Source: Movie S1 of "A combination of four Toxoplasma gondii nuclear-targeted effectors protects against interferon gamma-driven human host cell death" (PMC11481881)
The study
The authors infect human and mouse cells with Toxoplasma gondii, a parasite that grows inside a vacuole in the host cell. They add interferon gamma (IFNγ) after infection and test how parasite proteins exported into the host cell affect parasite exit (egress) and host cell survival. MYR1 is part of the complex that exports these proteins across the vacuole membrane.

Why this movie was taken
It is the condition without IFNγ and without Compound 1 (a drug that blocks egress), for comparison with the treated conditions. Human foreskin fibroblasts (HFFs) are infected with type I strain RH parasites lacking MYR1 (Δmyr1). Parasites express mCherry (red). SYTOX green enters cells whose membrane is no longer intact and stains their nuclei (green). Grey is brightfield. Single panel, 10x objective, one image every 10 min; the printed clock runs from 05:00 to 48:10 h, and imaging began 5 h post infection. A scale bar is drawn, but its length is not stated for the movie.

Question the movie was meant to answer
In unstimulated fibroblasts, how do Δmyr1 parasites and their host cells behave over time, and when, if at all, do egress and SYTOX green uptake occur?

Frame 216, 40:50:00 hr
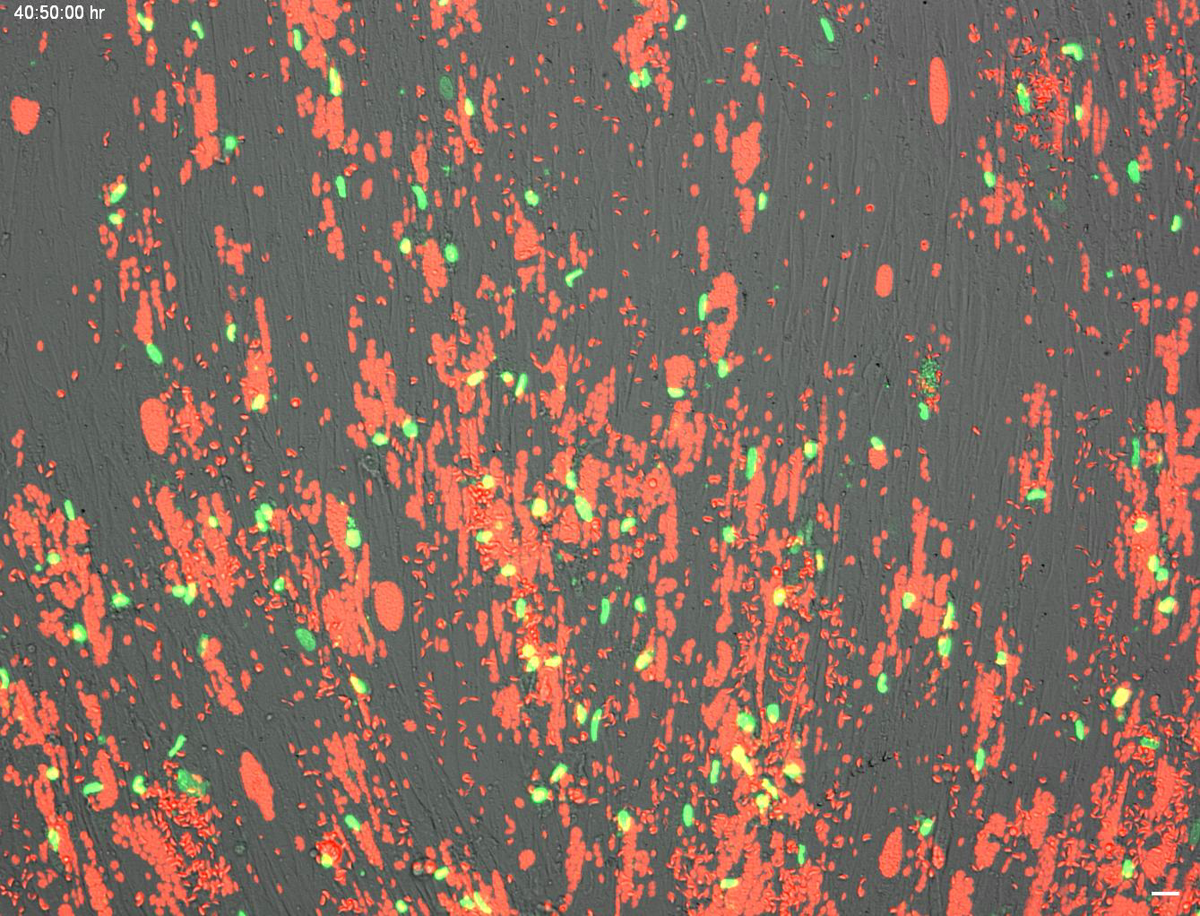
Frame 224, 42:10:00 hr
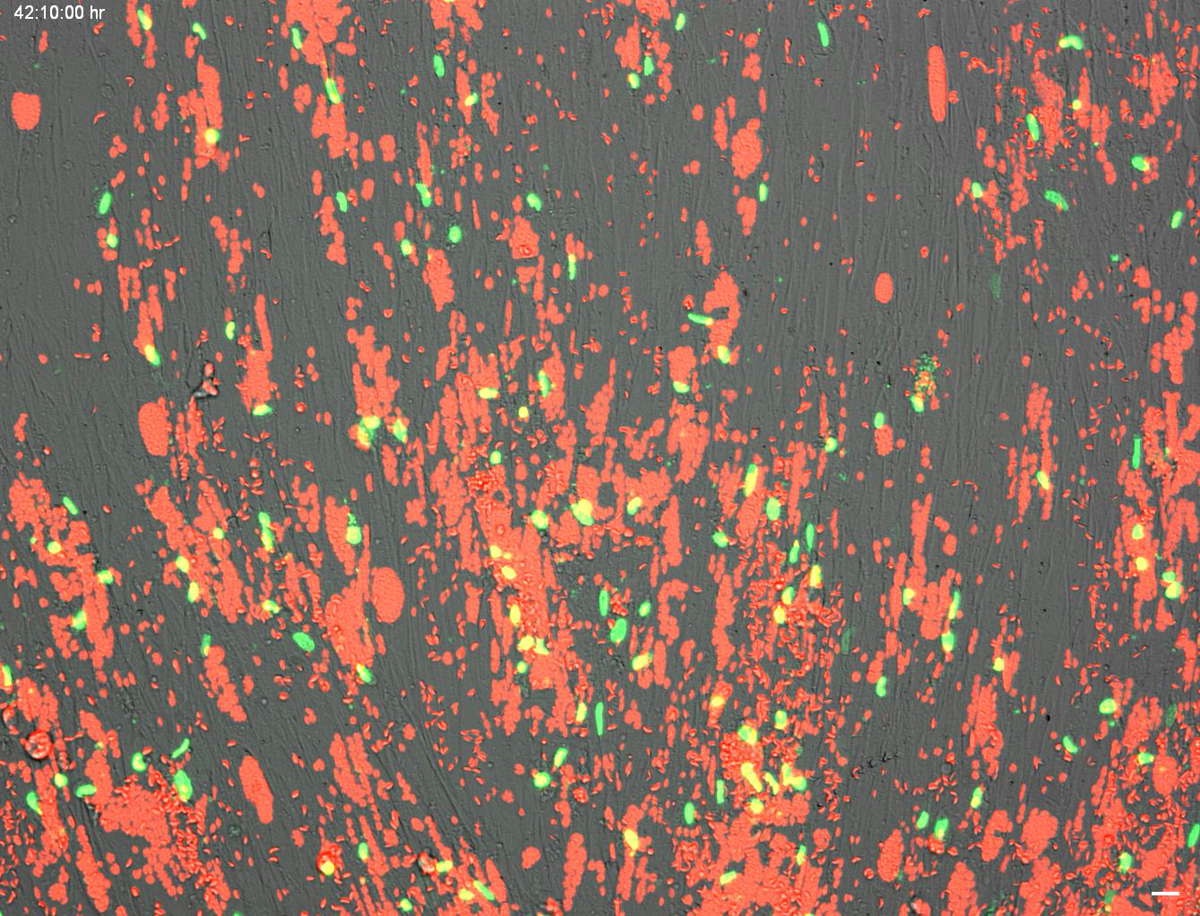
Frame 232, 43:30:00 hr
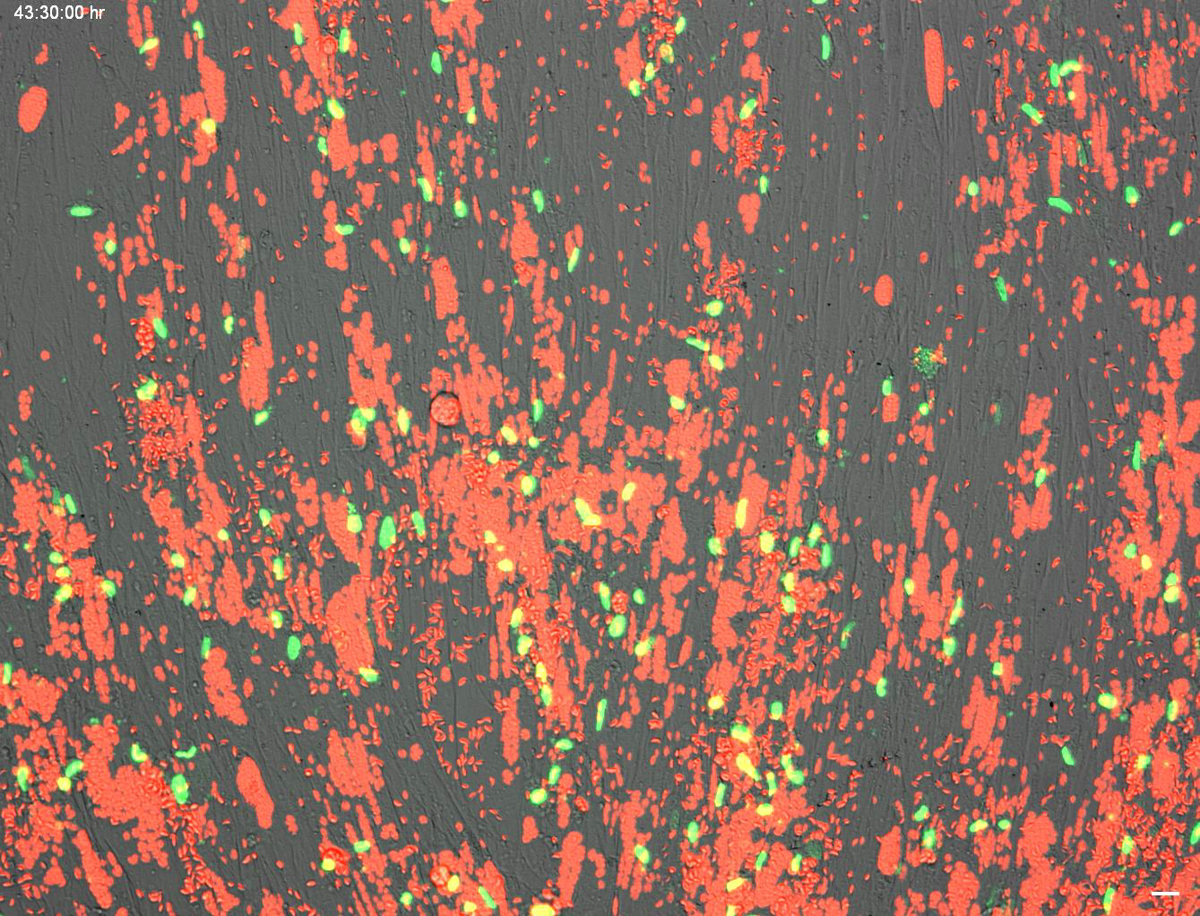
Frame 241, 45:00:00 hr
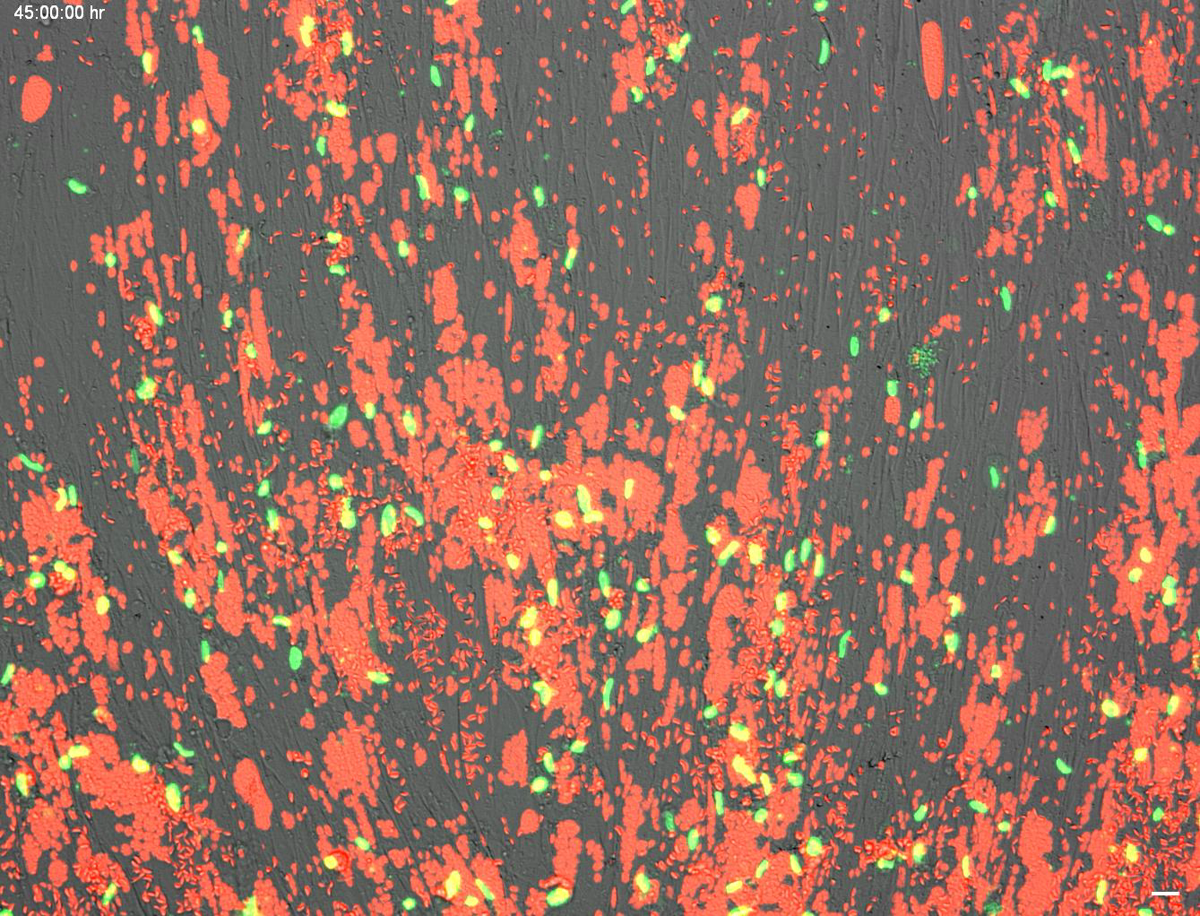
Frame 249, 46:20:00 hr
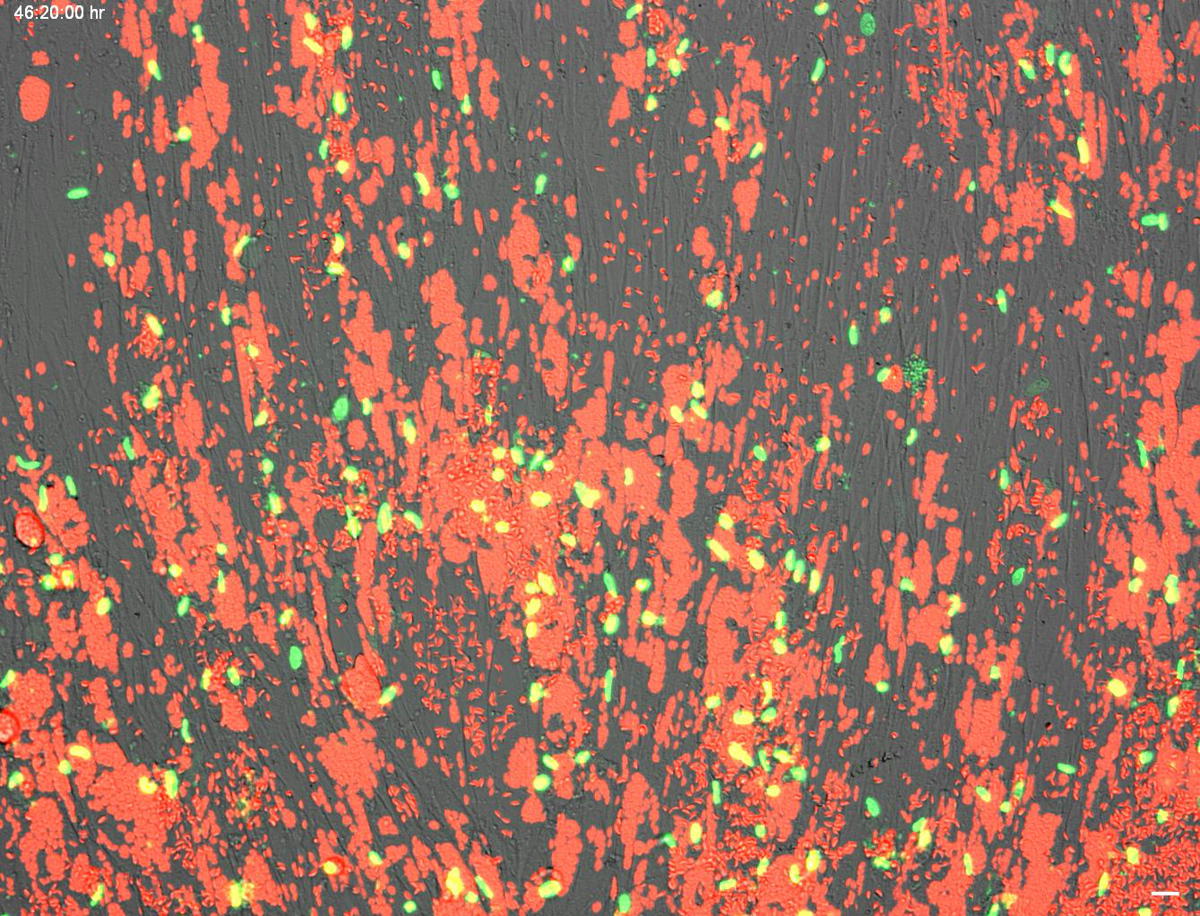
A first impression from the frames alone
Parasites break open inside a still-sealed fibroblast, without IFNγ. Notes from the full-rate movie record this vacuole shortening and turning granular at 40:10. At 40:20 smooth mCherry fills a fibroblast-shaped spindle. By 40:30 that mCherry is gone and many parasite-sized bodies are SYTOX-positive. The sheets show the speckled cluster from frame 215 to 260, unlike other openings, which scatter mCherry-positive parasites. Inference: parasites lost integrity and spilled mCherry through a ruptured vacuole into host cytoplasm before the host membrane failed. Immunity-related attack on vacuoles is usually linked to IFNγ, and none was added, so the trigger is unexplained. It could be a rare host-intrinsic attack, failed egress, or a lytic fault in the parasites. It is a single clear case.

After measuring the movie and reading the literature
Dying parasites spill protein into a sealed fibroblast
In one vacuole out of roughly 80-95 in an untreated human cell culture, red parasite protein appeared to flood the host cell for one 10-minute frame before the host became leaky, leaving a clump of dead-looking parasites while some living ones moved off.

What could not be tested comes first: there are no membrane or host-cytosol markers, no wild-type movie, and one image per 10 min. Rupture of the vacuole, the trigger and any link to MYR1 are therefore open.

Most openings I viewed in this untreated culture are ordinary: a smooth red body becomes scattered red parasites and a host nucleus turns green, as in Fig 1E. One vacuole of roughly 80-95, among the last large ones to open, did something else. From about 39:00 it shortened from 69 to 47 px and became granular. At 40:20 red filled a smooth, tapering, fibroblast-shaped spindle, the largest one-frame red event in the movie. At 40:30 diffuse red was gone, and nucleus and vacuole core turned green over the same frames. A compact speckled cluster stayed to the end.

The first reader's observation stands, with a correction: red, well-formed parasites surround the core, so some survived. The reading 'parasites leaked while the host was still sealed' is likely, about 0.75, because red filled the cell before strong nuclear green. It is not certain: green was already slightly higher at 40:20 (107 to 115 at the nucleus position), under a red overlay. Displayed red sums and texture also change in ordinary openings and rounding cells, so they do not prove it. That the specks are parasite nuclei is inferred; a separate intact host nucleus argues against chromatin.

The full sequence appears in none of the three other movies. One vacuole in Movie S3 and one site in Movie S4, both with Compound 1, lost red and became green-speckled, but next to a green nucleus or rounded green cell already present. They show that SYTOX-positive remains are not unique to this event; they do not repeat the order. A second late vacuole here shrank and opened with a few green specks, which hints at, but does not establish, a link with late opening.

The source passages, Fig 1 and the legends read do not describe this; Figs 2-5 were not opened, and Fig S7 was read only as text. The nearest opened paper shows rounding, vacuole rupture, parasite permeability and then host death in IFNγ-induced mouse fibroblasts, with some permeabilised parasites in uninduced cells. The order is therefore known. What remains new is one case in a large, late vacuole of an unstimulated human cell, with survivors.

Sporadic parasite death or aborted egress is the simplest trigger; host attack has no marker behind it. Faster imaging with vacuole and host markers, including wild type, would decide.

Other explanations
1. Live parasites filling the cell, or defocus (about 0.08). For: parasites line up along fibroblasts. Against: smooth fill, sharp neighbours in the same frame, and a speckled core in the next.
2. Host membrane failed first or at the same moment (about 0.12). For: shrinkage may be host rounding, as; green was slightly up at frame 213. Against: red still filled the whole spindle at 213, and strong nuclear green came only at 214.
3. Ordinary egress caught in a brief leak of mCherry already free in the vacuole. It is a version of the best explanation, since it also needs lysed parasites; the large SYTOX core suggests many were.
4. As trigger: host-intrinsic attack without IFNγ (about 0.15). For: order resembles the IFNγ-driven pathway in mouse cells. Against: large vacuole at 40 h, surviving siblings, and no repeat. Untested: no GBP or ubiquitin marker.
5. Specks are host chromatin (under 0.05). Against: an intact host nucleus stains separately beside the cluster.
6. Compression or spliced frame (under 0.03). Against: neighbours are continuous and the cluster lasts 47 frames.

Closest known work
PMC2629126 (opened, passages) is the nearest. In IFNγ-induced mouse fibroblasts, vacuole and parasites round up, the vacuole ruptures, about 20 min later the parasite is permeable to cytosolic protein, and about an hour later the host dies. It also reports a low percentage of permeabilised parasites in uninduced cells, and very occasional necrotic cells with moribund RH parasites in IFNγ-induced cells. Same: rounding, and parasite permeability before host lysis. Left as new, on one event: a large 40 h vacuole in a human cell without added IFNγ, parasite protein seen leaving into the host, and surviving siblings.
PMC11481881 (source, opened in passages): does not describe it where read.
Not opened, abstracts only: PMC6600649 (human GBP1 and macrophage death); PMC5119857 and PMC10732073 (IFNγ-driven control in human cells); PMC6294395 and PMC9113570 (PLP1 and vacuole permeabilisation at egress).

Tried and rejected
Automatic speck-cluster counting was dominated by compression noise and is not used. My first nucleus box was misplaced and was replaced. Integrated red and texture do not separate this event from ordinary openings or rounding cells and are not used as proof. The transient-red scan found the target, but its IFNγ-movie hit of similar size was a moved parasite group. Scan hits viewed in the Compound 1 movies were moving parasites or cells, or vacuoles losing red, not fills. Absence of a spill frame elsewhere is weak, because a fill lasts about one frame and dense late fields hide red.

